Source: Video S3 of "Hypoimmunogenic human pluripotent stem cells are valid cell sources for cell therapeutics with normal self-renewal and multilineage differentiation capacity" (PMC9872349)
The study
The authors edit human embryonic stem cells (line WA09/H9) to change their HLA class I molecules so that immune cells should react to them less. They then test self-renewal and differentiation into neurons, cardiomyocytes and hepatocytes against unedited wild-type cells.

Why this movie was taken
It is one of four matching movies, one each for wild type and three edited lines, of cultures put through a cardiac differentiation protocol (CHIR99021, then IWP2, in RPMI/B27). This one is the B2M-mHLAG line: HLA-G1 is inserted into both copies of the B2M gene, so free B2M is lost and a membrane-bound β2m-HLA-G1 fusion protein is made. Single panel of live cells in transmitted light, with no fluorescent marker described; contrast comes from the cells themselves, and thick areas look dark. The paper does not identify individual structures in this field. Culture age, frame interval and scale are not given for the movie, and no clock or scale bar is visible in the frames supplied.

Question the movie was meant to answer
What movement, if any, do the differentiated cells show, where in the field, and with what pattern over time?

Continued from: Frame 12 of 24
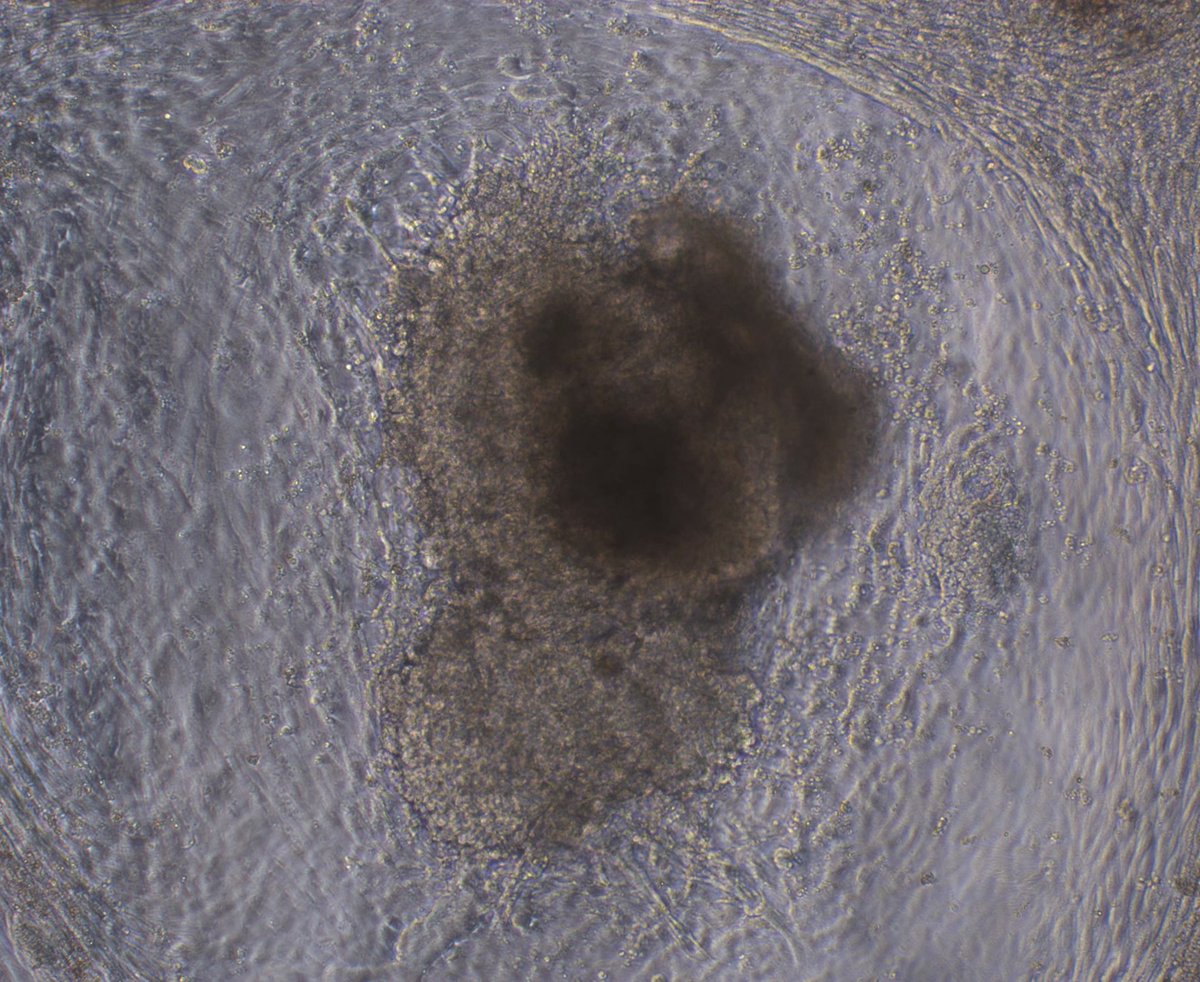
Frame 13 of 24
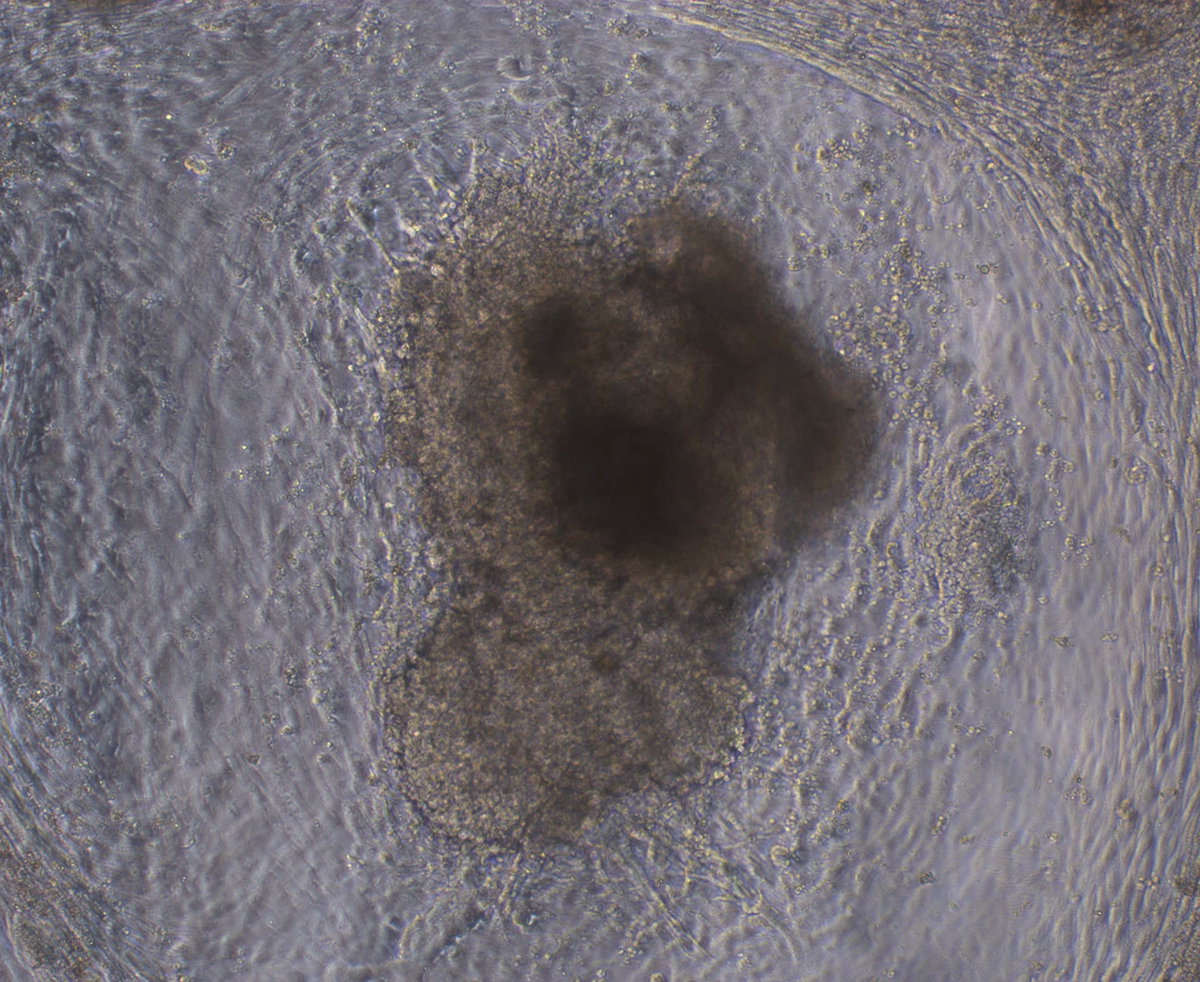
The aggregate contracts a third time, ending the long rest, with the same pattern and almost the same size as the second contraction. The lower lobe's free edge draws inward, its opposite margin moves in by more than half as much, and its bottom rises, while the small dense spot between them shifts about a third as far as the free edge. The upper skirt moves toward the mound and the core shifts toward the skirt and lobe. The lobe darkens slightly and blurs. The adjoining sheet is tugged; the aligned outer cells stay put.

The lobe narrows by about 3% and loses about 4–5% of its projected area, more than the upper skirt, while the sheet beside it is stretched inward. That argues against the sheet squeezing it, and favours active shortening within the lobe, probably by cardiomyocytes coupled to those in the mound.

Shortened states now fall at frames 3, 7 and 13, gaps of four and then six frames. The pause did not weaken the contraction, so the contractile machinery was still able to respond and the variation probably lies in triggering. Uneven sampling by the camera is the main alternative.

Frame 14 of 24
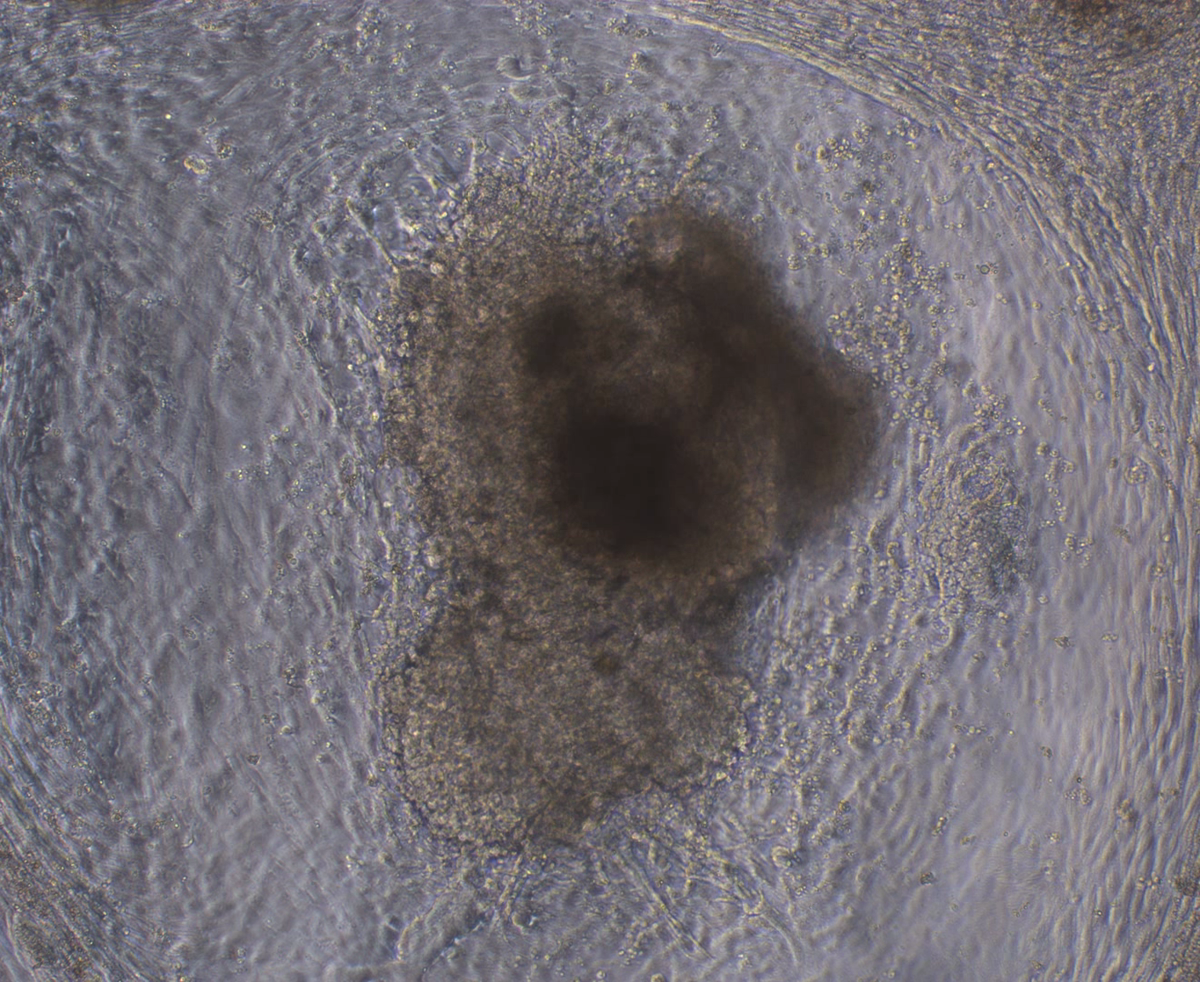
The aggregate has only begun to relax from its third contraction: nearly two thirds of the shortening is still present. The lower lobe's free edge and opposite margin move apart by roughly a third of their earlier approach, and the small dense spot between them shifts back by a similar share of its smaller movement. The upper skirt again trails the lobe, as it did in the previous relaxation. The aligned outer cells hold still.

The lobe widens about its middle, the reverse of how it narrowed, which supports shortening and release within the lobe itself. The repeated lag of the skirt fits either later excitation on that side or more viscous tissue there.

The first frame after each contraction has caught a different stage: over nine tenths recovered after the first, about two thirds after the second and little more than a third here. Different sampling within a similar twitch could produce this, but so could slower calcium removal and slower release of myosin.

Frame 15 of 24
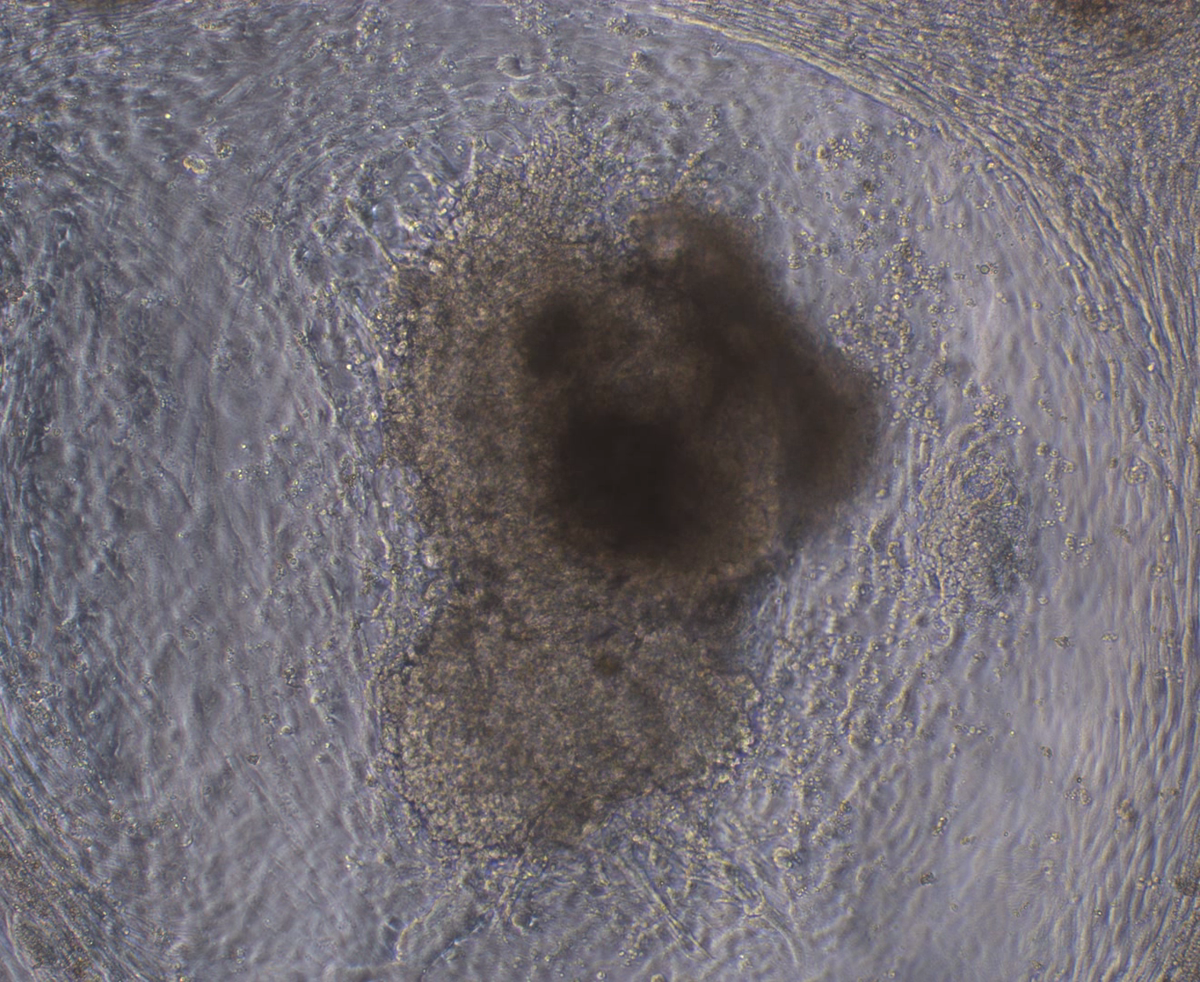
The aggregate goes through the main part of its third relaxation in this interval. Its shortening falls from nearly two thirds to about one seventh of the peak: the lower lobe's free edge moves well outward, its opposite margin returns the other way, the small dense spot moves back, and the upper skirt follows slightly behind. Texture in the lobe sharpens as the thick tissue settles back into focus. The aligned outer cells hold still.

This relaxation looks slower than the first. After the first contraction the tissue passed from nearly full shortening to under a tenth within one frame interval; here the middle of the recoil alone has taken an interval. Sampling at a different stage cannot explain that if frames are evenly spaced. If the cells are cardiomyocytes, slower calcium clearance or slower release of myosin could stretch the recoil. Viscous, matrix-rich tissue would slow every recoil, so it explains the difference less well. Uneven timing of the frames would mimic it, and the movie carries no clock to exclude that.

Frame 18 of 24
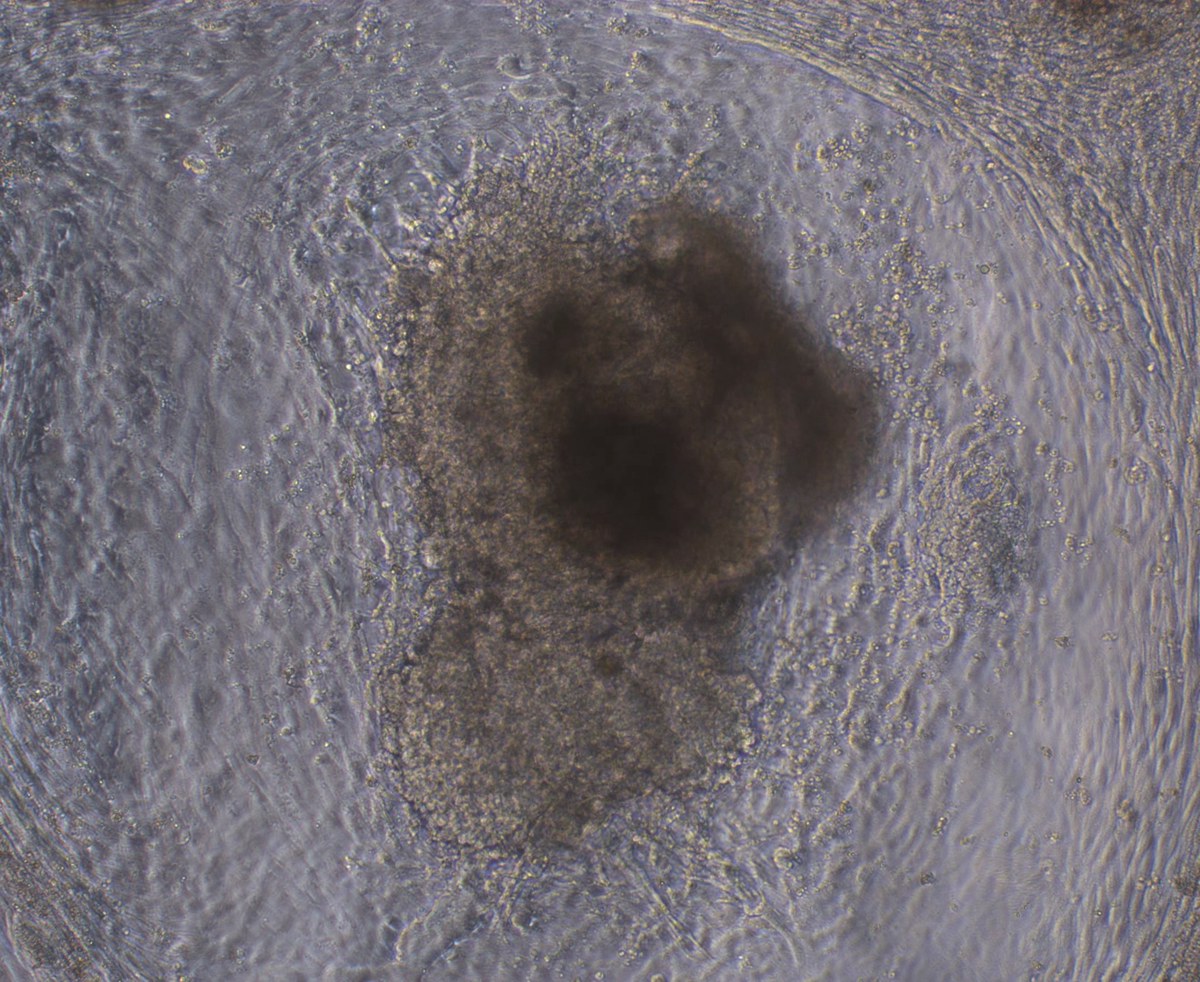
The aggregate loses the last of its third shortening and comes to rest. About a seventh of the displacement remained at frame 15; by frame 16 only about 4% is left, and it fades slowly through frames 17 and 18. The lower lobe's margins, its small dense spot and the patch beside the core then hold their positions. The surrounding sheet and the small cell cluster beside the mound show no new tug.

The very small, slow tail probably reflects viscous, matrix-rich tissue creeping back once the muscle has let go. The return to the same relaxed shape again argues against contractions progressively compacting the tissue. If the contractile cells are cardiomyocytes, they are probably between triggers, with little active tension.

The rest has now outlasted the first four-frame gap between contractions but not the second, six-frame one. It therefore fits either a longer cycle near six frames or uneven pacing; a fourth contraction around frame 19 would favour the former.

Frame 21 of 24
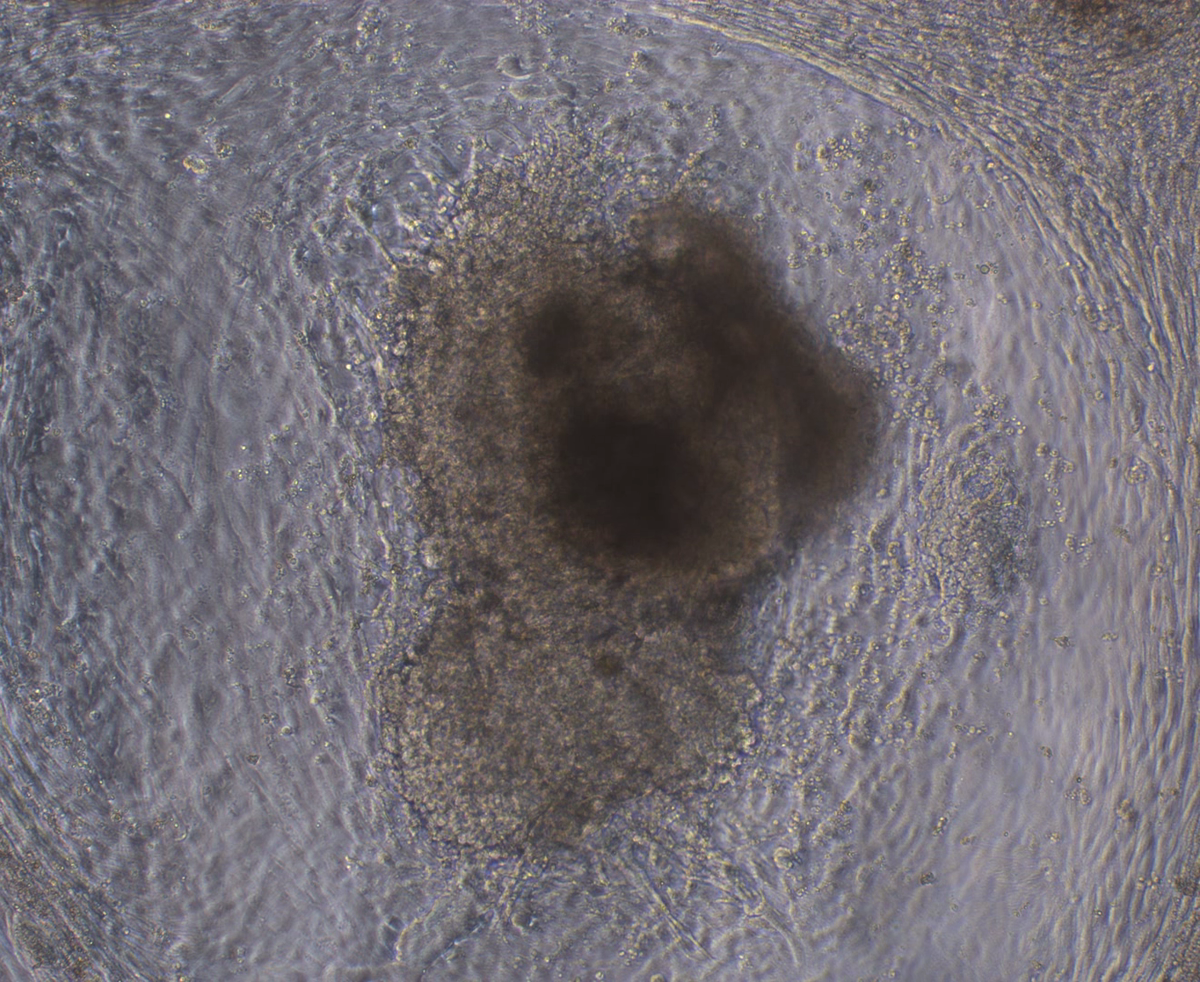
The aggregate is still resting, and the fourth contraction that a six-frame cycle would have placed near frame 19 is not seen. Through frames 19, 20 and 21 the lower lobe's margins, its small dense spot and the dense core hold their relaxed positions. The sheet and small cell cluster beside the mound show no tug either.

Eight frames have now passed since the shortened state at frame 13, longer than either earlier gap. Each earlier beat left displaced tissue in at least two successive frames, so a fourth beat of that kind would have been caught. The gaps run four, six, then at least nine frames, which could mean slowing or simply erratic triggering; three intervals cannot separate these. The pacing cells may be drifting to threshold more slowly, or excitation may be failing to spread. Cooling is one possible cause: other stem cell-derived cardiomyocytes beat more slowly as they cool and stop near 20 °C (PMC10098744), but temperature is not reported for this movie. Longer rests together with a slower last relaxation would also appear if later frames were taken closer together. The pause alone cannot be linked to the B2M edit.

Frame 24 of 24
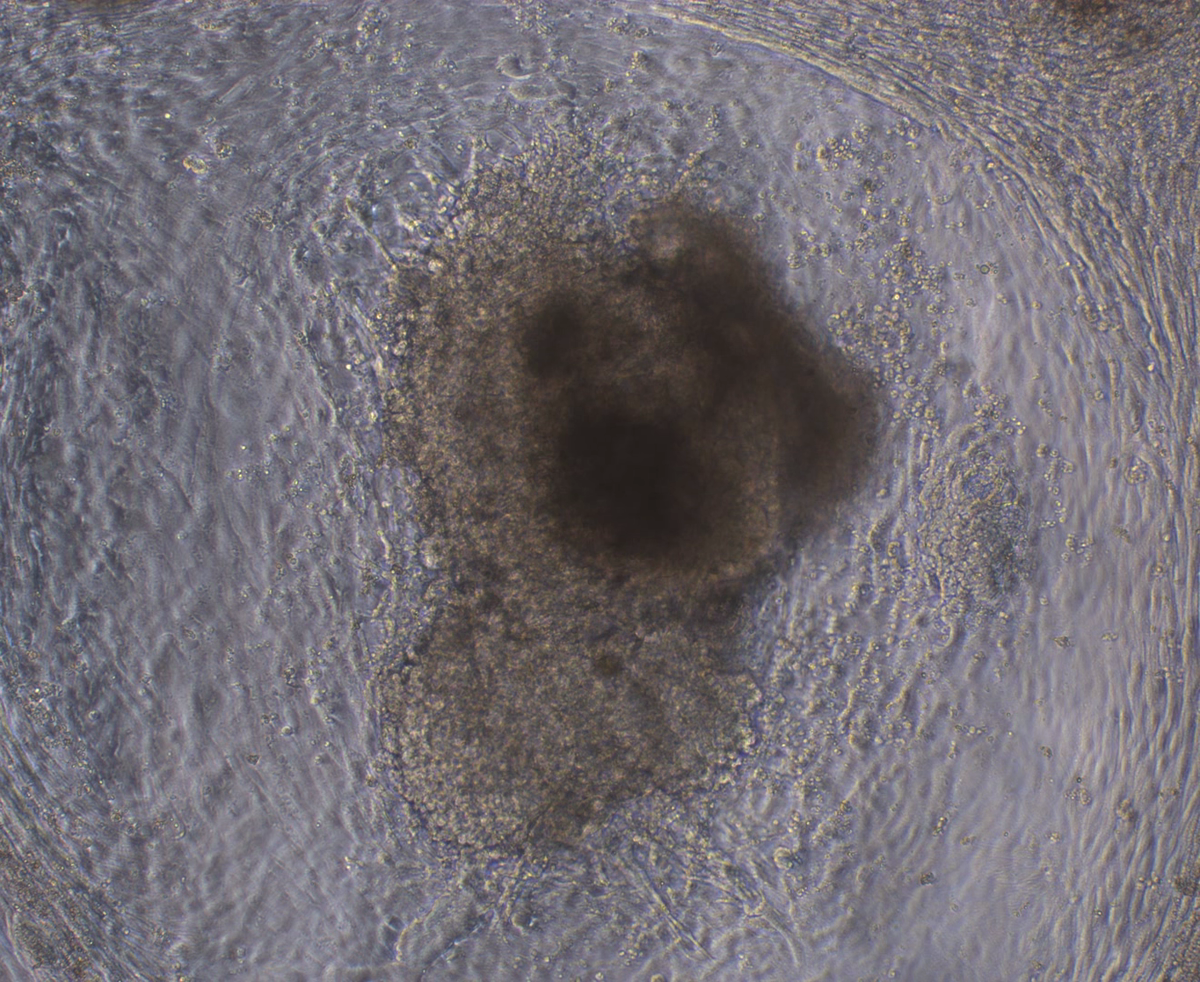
The aggregate ends the movie at rest, with no fourth contraction. Through frames 22, 23 and 24 the dense core, the lower lobe's margins and its small dense spot keep their relaxed positions. The sheet and small cell cluster beside the mound show no tug, so neither appears to be contracting on its own.

The tissue has shown no new shortening in the eleven frames since its third contraction. Because the movie stops before another one, this last gap has only a minimum length, twelve frames; it cannot show whether firing slowed, stopped or remained erratic. A beat like the earlier ones would have left displaced tissue in at least one frame, so a hidden beat is unlikely if the frames are evenly spaced.

Overall, the edited culture made three reversible contractions, centred on the aggregate and repeated with nearly the same pattern and size. Nearby sheet and the small cluster were carried slightly with it. That fits coupled cardiomyocytes with working contraction and relaxation but intermittent triggering, suggesting that losing free B2M does not prevent beating. Cell identity still needs markers, and an effect on rate needs several wild-type and edited cultures with known timing.

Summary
The edited culture formed a dense, multilayered aggregate on a spread sheet of elongated cells, and the aggregate contracted and relaxed three times. At frames 3, 7 and 13 nearly its whole rim drew inward: both margins and the bottom of the lower lobe converged, the upper granular skirt moved toward the mound, and the dense core shifted toward the skirt and lobe. The lobe narrowed by about 3% and lost about 4–5% of its projected area each time. The three contractions had nearly identical patterns and sizes within about 10%. Over nine tenths of the first had reversed by frame 4. The second was two thirds reversed at frame 8 and finished by frame 9; the third was little more than a third reversed at frame 14, mostly reversed at frame 15 and essentially over by frame 16. The tissue then stayed relaxed to frame 24 in its starting shape, which argues against steady compaction.

The likeliest mechanism is a network of cardiomyocytes: spontaneous depolarisation brings in calcium, further release from the sarcoplasmic reticulum lets myosin pull on actin, and gap junctions coordinate the shortening. Calcium removal then permits relaxation, helped by elastic recoil. None of these molecular steps is visible here. B2M has no known direct role in them, so beating without free B2M is plausible.

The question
The differentiated tissue showed intermittent, reversible contraction, centred on the aggregate and largest around its rim, especially at the lower lobe's free edge. The adjoining sheet was dragged inward and the small neighbouring cluster shifted slightly with each beat; the aligned cells farther out did not move. The movie answers clearly whether and where movement occurs. It answers the timing only partly. Successive contractions were four and six frames apart, then none came for at least twelve, so no regular rhythm was established. Each beat left displaced tissue in two or more successive frames, so beats of this kind are unlikely to have been missed if frames were evenly spaced. The unknown frame interval prevents a rate. In the matching wild-type movie, also 24 frames long, the tissue contracts every three to four frames throughout, so this culture beats less often and less evenly per frame. One field per line, with unknown timing and culture age, cannot attribute that to the edit. Cell identity remains untested here.

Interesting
First, the rests lengthened and the third relaxation seems slower than the first: its middle portion alone took a frame interval, whereas the first passed from nearly full shortening to under a tenth within one. Slower calcium handling and pacing could link the two, and cooling is one possible cause, since other stem cell-derived cardiomyocytes slow as they cool and stop near 20 °C (PMC10098744). Frames taken closer together later in the movie would look the same. I am fairly sure of the sampled difference, but unsure why. Longer, faster, time-stamped recording at controlled temperature, with voltage dye and several cultures of each line, would separate these.

Second, the lower lobe shrank toward its own middle in all three beats, more than the upper skirt did, while the sheet outside was stretched. It probably contains its own contractile cells rather than being towed by the mound or squeezed by the sheet. Confidence is moderate, because tissue moving out of focus also distorts apparent strain. The upper skirt relaxed slightly behind the lobe, which could mean later excitation or stickier tissue. Calcium imaging, cutting the lobe free, and cardiac troponin T staining would test this.

Third, motion does not stop at the aggregate's border. The sheet is pulled along and its movement fades with distance, to almost nothing within roughly a third of the aggregate's length, then recoils. Such stretched, decaying motion fits a passive, attached sheet carrying force from the aggregate, though no marker shows that it is non-contractile. Troponin, vimentin and connexin 43 staining with traction-force microscopy would help.

